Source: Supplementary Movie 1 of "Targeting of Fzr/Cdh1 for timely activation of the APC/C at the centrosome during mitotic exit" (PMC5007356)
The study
The authors ask where in the cell Fzr (also called Cdh1), an activator of the ubiquitin ligase APC/C, is found in Drosophila, what places it there, and whether its location matters for protein destruction in the cell cycle. Earlier work had seen GFP-Fzr at centrosomes in early syncytial embryos, whose division cycles are unusually rapid and lack gap phases.

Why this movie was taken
To follow Fzr live in a cell type with a conventional cell cycle, the neuroblast (neural stem cell) of the third-instar larval brain, dissected and slightly squashed. No mutation or RNAi is described for this movie. Green is GFP-tagged Fzr; red is mCherry-Tubulin (wor-Gal4 driver), showing microtubules and used to stage mitosis. Left panel: merge; right panel: the green channel alone. Spinning-disk confocal, single optical sections, 100x lens. The printed clock (min:s) runs from -02:20 to 20:00, about 20 s per frame; in the matching figure, zero is nuclear envelope breakdown. Scale bar 5 µm. Neighbouring cells are also in view.

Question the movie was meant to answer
Where is GFP-Fzr in the neuroblast, and does its location or level change as the cell goes through division?

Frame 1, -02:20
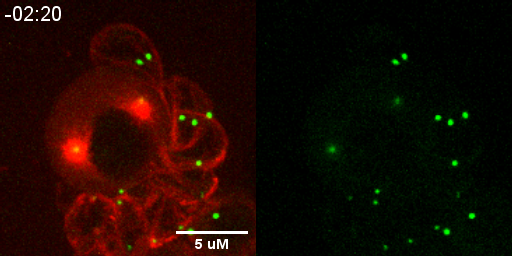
The large cell is a neuroblast, a stem cell that divides asymmetrically to renew itself and bud off a smaller ganglion mother cell. Its two centrosomes, centrioles wrapped in pericentriolar material, nucleate the microtubules that will build the spindle. Fzr recruits substrates such as mitotic cyclins to APC/C for ubiquitination. From other work, Cdk phosphorylation keeps Fzr from activating APC/C until mitotic exit, and Fzr then holds cyclins low through G1. The movie asks whether its place or amount follows that switch.

The neuroblast is now in late prophase: both centrosomes have matured into dense microtubule asters and moved well apart around the nucleus, though not yet fully opposite each other. The nucleus still excludes tubulin, so its envelope is an effective barrier, consistent with the clock.

GFP-Fzr already marks both centrosomes, as a small focus within each aster, the one at the upper centrosome weaker and toward its outer side. A dim, diffuse Fzr pool also fills the cell above the level outside it, somewhat lower in the nucleus than in the cytoplasm, though tubulin bleed-through may add to the cytoplasmic value. Smaller neighbours, with microtubules lining their periphery rather than forming asters, carry much brighter compact dots, some paired. These are probably centrosomes of non-mitotic progeny, suggesting that centrosomal Fzr varies with cell-cycle state or cell type, although focal depth could contribute in a single optical section.

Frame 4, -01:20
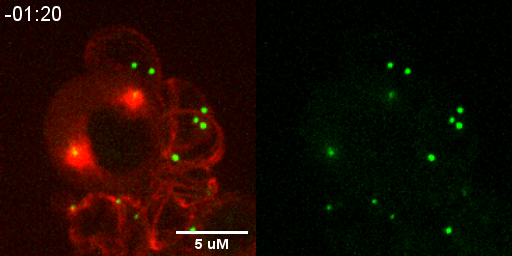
The neuroblast is still in late prophase, holding two mature centrosomes at the nucleus before its envelope opens. The nucleus continues to exclude tubulin, and the asters stay dense, about 5.5 µm apart, without moving clearly closer to opposite sides.

Fzr stays as a focus in each aster with no rise beyond frame-to-frame flicker, so its centrosomal amount is roughly steady in these last minutes before breakdown. The dim nuclear Fzr pool, in contrast, grows slightly, by about a fifth, while nuclear tubulin does not change; this could be slow nuclear import, but the signal is close to background. The offset I noted at the upper centrosome is not stable: the focus sits more centrally in between, so it need not mean a distinct attachment site.

In the neighbours, the bright Fzr dots wander by a micron or more within tens of seconds. The pair in the upper cell appears to part and then approach again. These centrosomes lack asters, so they are probably poorly anchored and pushed or carried along microtubules. Many stay brighter than the neuroblast's foci while moving, making focal depth alone a less likely explanation for the difference.

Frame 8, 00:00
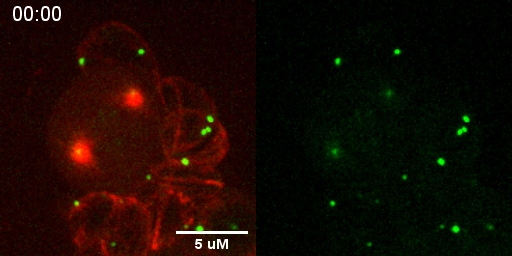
The neuroblast's nuclear envelope has now lost its barrier function, the step that gives microtubules access to the chromosomes. The nucleus still excludes tubulin at -00:40, its edge is fading at -00:20, and by 00:00 tubulin is nearly even across the former nuclear space, so free tubulin equilibrates within about 40 s. The surrounding cytoplasm dims, consistent with dilution into that space, and the asters look more compact. No spindle fibres are visible between them yet.

Fzr also rises in the nuclear space, slowly through late prophase and faster as the barrier fails. By 00:00 it is slightly higher there than in the cytoplasm, although tubulin is even, so Fzr does not merely mix in but is weakly retained, perhaps on chromosomes. At both centrosomes the foci are still present at close to their prophase strength, so at the moment of breakdown there is neither a clear loss nor a burst of recruitment.

In the upper neighbour, the paired dots lie close together at -01:00, then sit more than 4 µm apart by -00:40 and remain separated. If these are the same two centrosomes, that speed suggests motor-driven transport rather than passive drift, but a single optical section cannot exclude exchange from another plane.

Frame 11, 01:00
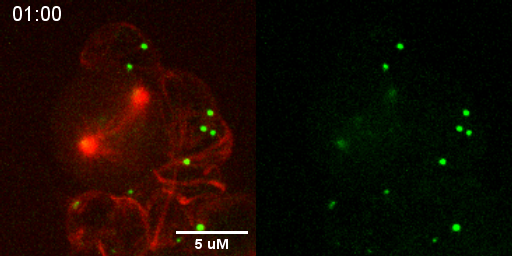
The neuroblast has entered prometaphase and is building its spindle, with centrosomal microtubules growing into the space the nuclear envelope had closed off. Short fibres project from the lower aster at 00:20, both asters reach inward by 00:40, and by 01:00 a curved bundle links the centrosomes while another extends from the lower one into the former nucleus. The link is bowed, and the centrosomes have been drawn together from about 5.5 to 4.7 µm, so this is an early, unbalanced spindle in which inward pull still exceeds outward sliding. Kinetochore capture is probably beginning, but chromosomes are unlabelled.

Fzr begins to leave the centrosomes as soon as the envelope opens. Both foci drop at 00:20 and by 00:40 stand at roughly 55 to 70% of their prophase strength, while tubulin at the poles stays dense, so a focus shift or the loss of microtubules does not easily explain it. Meanwhile a dim Fzr haze fills the former nuclear space above the cytoplasmic level and the region where fibres are growing, so Fzr is not confined to centrosomes.

In the upper neighbour, the two bright dots, about 4 µm apart at 00:20, are under 2 µm apart by 00:40. This second rapid approach strengthens the case for motor-driven transport, although exchange between planes remains possible.

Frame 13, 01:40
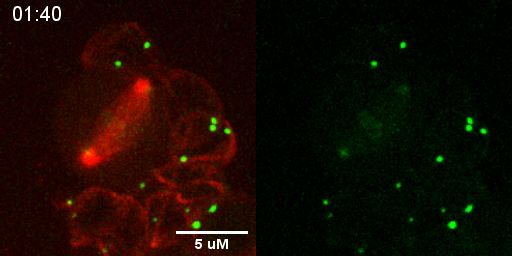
The neuroblast has turned its lopsided prometaphase array into a straight, bipolar spindle within 40 s. The bowed link broadens at 01:20, and by 01:40 microtubules fill a spindle-shaped body between two focused poles. The centrosomes move from about 5 to 6 µm apart, probably driven by sliding of antiparallel microtubules, with cortical pulling possibly helping. Chromosome capture is presumably continuing, but metaphase alignment cannot be judged without a chromosome marker.

Fzr gathers at the spindle's equator as the spindle forms: by 01:40 a clumpy patch there is about three times the cytoplasmic level and clearly above the rest of the spindle. Tubulin is no denser at the equator than nearer the poles, so bleed-through cannot make this patch. Its position and clumps suggest kinetochores or chromosomes; GFP-Fzy, the related APC/C activator, forms much brighter clumps in the same zone in the study's companion movie, described there as kinetochores. At the poles Fzr has not recovered from its drop after envelope breakdown: the lower focus holds its reduced level and the upper one fades further.

Neighbours' bright dots keep wandering; in the right-hand cell, two now sit nearly touching, while their microtubules remain peripheral.

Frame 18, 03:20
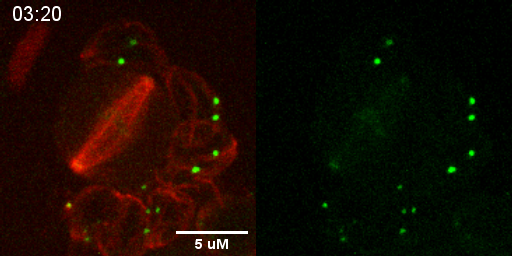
The neuroblast spindle is elongating toward a steady length as its microtubules become organised into bundles. The poles move from about 6 µm apart to roughly 7.5 µm by 02:20-02:40, then barely separate further, suggesting that outward sliding is now roughly balanced by inward forces and microtubule loss at the poles. Tubulin becomes concentrated in bundles along the spindle's sides, converging on narrower poles. This resembles late prometaphase or early metaphase, with no sign of anaphase.

Fzr keeps leaving the poles and now stands at roughly a third of its prophase strength at each, the upper focus especially faint. The lower pole's tubulin is as dense as before and the equatorial Fzr signal barely changes, so neither focus nor bleaching accounts for most of this loss. The equatorial patch remains a steady, clumpy band two to three times the cytoplasmic level, around where chromosomes should be gathering. A weaker haze covers the rest of the spindle, so the likely picture is a main pool at kinetochores or chromosomes plus a small spindle pool, to which tubulin bleed-through may add a little.

In the right-hand neighbours, the nearly touching dots separate by 02:00 and stay bright, so the contrast with the neuroblast's centrosomes persists.

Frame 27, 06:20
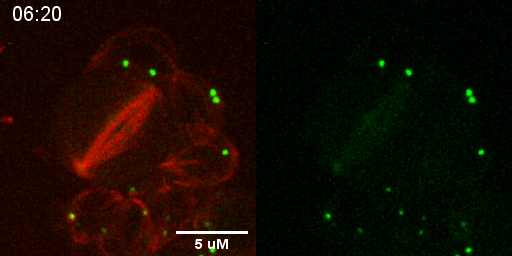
The neuroblast is holding a metaphase-like spindle: pole separation stays near 7.5 µm throughout, while the microtubule bundles enclose an increasingly clear, lens-shaped core. This steady length suggests balanced forces and, presumably, a wait for the spindle checkpoint to be satisfied, with no clear anaphase yet.

Fzr keeps its equatorial patch at a nearly constant level through about 05:40, often resolved into clumps on either side of the core. That persistence supports a real chromosome- or kinetochore-associated pool. At 06:00-06:20 the patch begins to weaken, while the dimmer haze along the rest of the spindle stays at the level it has held since the spindle formed. The equatorial pool is therefore starting to be lost rather than visibly spreading along the spindle. Fzr remains as a weak but persistent focus at the lower pole and is barely detectable at the upper one, so the centrosomal minimum has been reached and there is no surge.

The neighbours' paired centrosomes repeatedly approach and separate, the upper pair closing to under 1 µm by 05:40 and parting to about 2 µm by 06:20. Their Fzr stays bright, though some dots vanish and return, showing that exchange between planes does occur.

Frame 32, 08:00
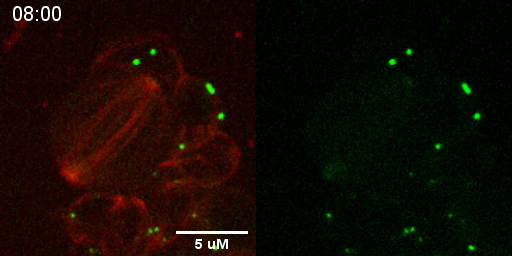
The neuroblast has entered anaphase, dismantling its compact metaphase spindle. The spindle begins to loosen at 07:20, and by 07:40 its dense fibres have thinned and splayed into separate bundles around a wide, tubulin-poor middle, while the poles move from about 7.5 to 8.5 µm apart. This fits kinetochore fibres shortening as chromatids move poleward, while remaining interpolar microtubules slide the poles apart, although chromatids are unlabelled. In other work, APC/C with Fzy (Cdc20), not Fzr, triggers this step.

The equatorial Fzr patch fades into the general spindle haze between 06:20 and 07:00, before the spindle loosens, so Fzr leaves the equator ahead of visible anaphase. The haze itself is unchanged until about 07:20 and then falls together with spindle tubulin, as expected for a pool that sits on, or partly reflects, spindle microtubules. At 07:40-08:00 a weak, broader Fzr patch appears around the lower pole. It could be residual Fzr arriving there on chromatids or kinetochores, as GFP-Fzy signal does in the companion movie, or early recruitment to pericentriolar material. A small focus is also a little clearer again at the upper pole. Both are far dimmer than the neighbours' centrosomes, whose bright dots keep moving.

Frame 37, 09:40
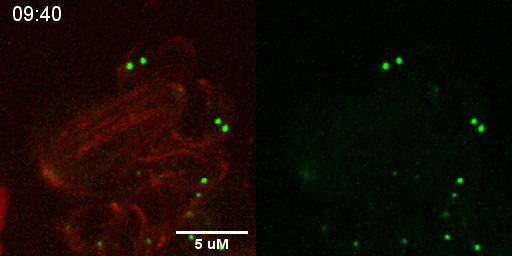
The neuroblast is in anaphase B, pushing its two poles apart. Pole separation grows from about 8.5 to nearly 11 µm, with most of the gain before 09:00 and then a slowdown. The remaining microtubules straighten into long parallel bundles while polar tubulin fades, consistent with kinetochore fibres being lost and motors sliding interpolar microtubules apart. The spindle axis also swings by roughly 15°, perhaps as the lengthening spindle settles against the cortex. No furrow is visible yet.

Fzr stays weak but travels outward with both poles: a diffuse patch at the lower one, and a small, faint focus now recurring at the upper. Tracking the poles while tubulin there declines favours binding to centrosomal material over microtubules, though nearby chromatids remain possible. Fzr is not visibly enriched on the central bundles, and there is no clear rise.

In the upper neighbour, the bright pair separates, one dot drops out of focus, and both are close together again by 09:20, so these centrosomes remain mobile and strongly Fzr-positive.

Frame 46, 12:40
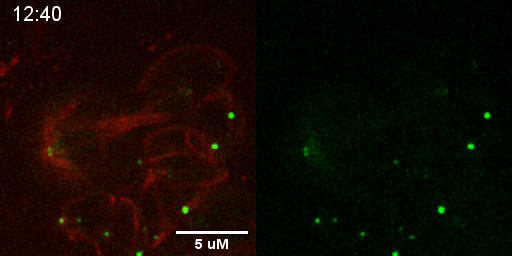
The neuroblast has moved from anaphase B into telophase and is probably dividing its cytoplasm. Pole separation holds at about 10.5 to 11.5 µm while the interpolar bundles gather from 10:40, forming one dense central bundle by 12:20. An ingressing contractile ring would do this, though the furrow itself is unlabelled. Microtubules regrow outward from the lower pole, presumably the self-renewing side, building a broad aster.

Fzr is now returning to that centrosome, roughly doubling between 09:40 and 12:40. From 10:20 the diffuse patch tightens into a focus, and from about 11:00 this focus is often resolved as two dots some 0.3 µm apart, probably the two centrioles. From about 11:20 a haze also sits just inside this pole, beside the aster, where chromatin should be reforming a nucleus, and reaches more than twice the level deeper in the cell. This is the expected time for falling Cdk activity to permit APC/C-Fzr binding, but location does not show activity. The opposite pole has only a faint patch that does not rise, and the central bundle shows no enrichment beyond what bleed-through could give.

In the right-hand neighbour, the bright pair separates to about 2.4 µm; the upper neighbour's dots leave the section.

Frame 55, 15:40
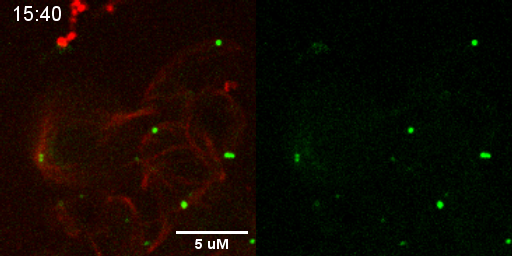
The neuroblast is in late telophase, with the link to its smaller daughter being compacted into what is probably a midbody precursor. The interpolar bundle narrows steadily and shortens from roughly 5 to 3.5 µm, as expected when a contractile ring squeezes overlapping microtubules together; whether the cells have fully separated cannot be judged. At the retained pole, microtubules spread into a shallow arc around a tubulin-poor space, probably the re-forming nucleus.

Fzr keeps accumulating at that centrosome, rising by a further third or so to near its late-prophase strength, though still below the neighbours' level. The focus stays a close pair about 0.3 µm apart, with two similar lobes in most frames, which makes two centrioles, each carrying Fzr, more convincing. The spacing does not grow, so the pair is not visibly separating. The adjacent haze persists and is slightly fainter by 15:40. At the daughter-side pole a much weaker Fzr focus stays in place without rising, so the return of Fzr is, in this section, confined to the retained side.

The right-hand neighbour's pair closes from 2.4 µm to touching by 14:20 and stays together. A bright dot that appears near the bundle's far end at 14:20 lies over 2 µm from the daughter-side focus, so it more likely belongs to an adjacent cell.

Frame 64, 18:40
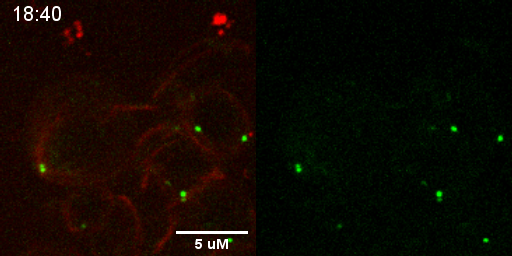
The neuroblast is settling into its next interphase, rearranging mitotic microtubules into a cortical array around the probable new nucleus. The polar aster spreads into a thin arc around the tubulin-poor space, while the central bundle narrows and shortens from about 3.5 to 3 µm, as expected for a maturing midbody. Tubulin also dims in the neighbours, so bleaching probably contributes. Completed abscission cannot be judged.

Fzr continues to build up on the retained centrosome, from about 120 to 150 or more on the display scale despite flicker such as the dip at 18:20, so that its focus is now brighter and more compact than in late prophase. It remains a close pair about 0.3 µm apart in every frame, so the two presumed centrioles stay together. The pair shifts under 1 µm along the cortex, with its arc. The haze beside it declines gradually by about a third but stays above the level deeper in the new nucleus. The daughter-side focus remains faint and flat.

The right-hand neighbour's touching pair probably splits by 17:40, giving dots about 2.7 µm apart, though one could have entered from another plane. The dot near the bundle's far end moves along a neighbouring microtubule arc and dims by 18:40, as expected for a centrosome of an adjacent cell.

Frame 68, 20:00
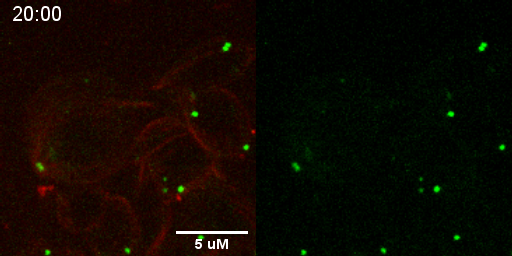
The neuroblast is staying in its early-interphase arrangement: microtubules still form a thin cortical arc around the probable new nucleus, and the presumed midbody remnant holds at about 3 µm. Completed abscission still cannot be judged.

Fzr remains on the retained centrosome as a close pair, still about 0.3 µm apart at 20:00, so the two presumed centrioles have not moved apart. In other work, neuroblast centrioles separate in the interphase after telophase [PMC7433902], a step not reached here. The pair is no brighter than at 18:40, so the rise has reached a plateau. The adjacent haze also persists faintly. Over the whole division, centrosomal Fzr falls after envelope breakdown, is lowest from metaphase to anaphase, and returns in telophase, a time course that matches the expected Cdk cycle, though neither activity nor function is tested here. The daughter-side focus is still present, at about a quarter of the retained one, with only a possible rise in the last two frames.

In the upper neighbour, one bright dot returns to the section at 19:00; two lie about 1.3 µm apart at 19:40 and touch by 20:00. The right-hand pair separates from about 3.3 to 4.3 µm, so these centrosomes stay mobile and brighter than the neuroblast's.

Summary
The neuroblast moves from late prophase (-02:20) through nuclear envelope breakdown (00:00) to early interphase (20:00). Its two centrosomes organise a bipolar spindle by 01:40, and a metaphase-like spindle about 7.5 µm long then holds to about 07:00. Anaphase is visible by 07:40. Sliding interpolar microtubules probably push the poles to nearly 11 µm by 09:40, and the remaining bundles compact into a presumed midbody from 10:40 onward. The retained side ends with a cortical microtubule arc around the probable new nucleus.

Fzr is steady at both centrosomes in late prophase, begins to drop once the envelope opens (00:20), and falls to a third or less by metaphase. As it drops, Fzr fills the former nuclear space and, by 01:40, forms a clumpy equatorial patch about three times the cytoplasmic level. The patch weakens from 06:00 and is gone by 07:00, before visible anaphase; a dimmer spindle-long haze then falls with spindle tubulin. Fzr returns to the retained centrosome from 10:20, as two close dots from about 11:00, rises until about 18:40 and then plateaus. In other work, falling Cdk activity at mitotic exit lets Fzr activate APC/C; this timing fits, but activity is not measured here.

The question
GFP-Fzr is mainly at the neuroblast's centrosomes, and its level there changes with division. It is moderate in late prophase (-02:20), roughly 55 to 70% of that by 00:40-01:00, lowest from metaphase into anaphase (06:20-08:20), and rises through telophase (12:40) to a compact focus somewhat brighter at its peak than in prophase (18:40-20:00), though similar in total because the prophase focus is more diffuse. A second, transient pool sits at the spindle equator from prometaphase to late metaphase.

The movie answers location clearly and the change in level well for one cell. The early drop happens within a minute while polar tubulin stays dense, and the later rise exceeds the starting peak, so bleaching and focus cannot produce the pattern, though they add scatter in single sections. The late rise is secure only at the retained pole. What recruits Fzr, and whether its location matters for protein destruction, is not tested in this movie; other work reports that Spd2 recruits Fzr to interphase centrosomes [PMC10074082].

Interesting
1. Aster-free neighbours carry much brighter Fzr dots throughout, and these move by microns. Fzr may load onto centrioles in interphase or differentiating cells without needing abundant pericentriolar material. The brightness difference is certain; its cause is not. Cell-type and cell-cycle markers, a centriole marker and z-stacks would test this, and brief microtubule depolymerisation would test the motility.

2. The equatorial patch appears as centrosomal Fzr falls and is lost just before visible anaphase, without spreading along the spindle. Some Fzr may bind kinetochores or chromosomes: the related activator Fzy makes similar but far brighter clumps in the companion movie. Confidence is good that the patch is real and moderate for kinetochores. Histone and kinetochore markers, and a soluble GFP control, would test it.

3. After anaphase, Fzr strengthens at the retained pole while a daughter-side focus, followed to 20:00, stays at about a quarter of it. This could be asymmetric recruitment; other work finds that the neuroblast's cortical centrosome alone keeps its pericentriolar material in interphase and describes GFP-Fzr there as asymmetric [PMC10074082]. The retained focus is two dots whose 0.3 µm spacing does not grow, so the presumed centrioles have not yet separated. Confidence is good for the pair and moderate for asymmetry, given focus. Z-stacks with centriole and polarity markers, and super-resolution imaging, would decide.

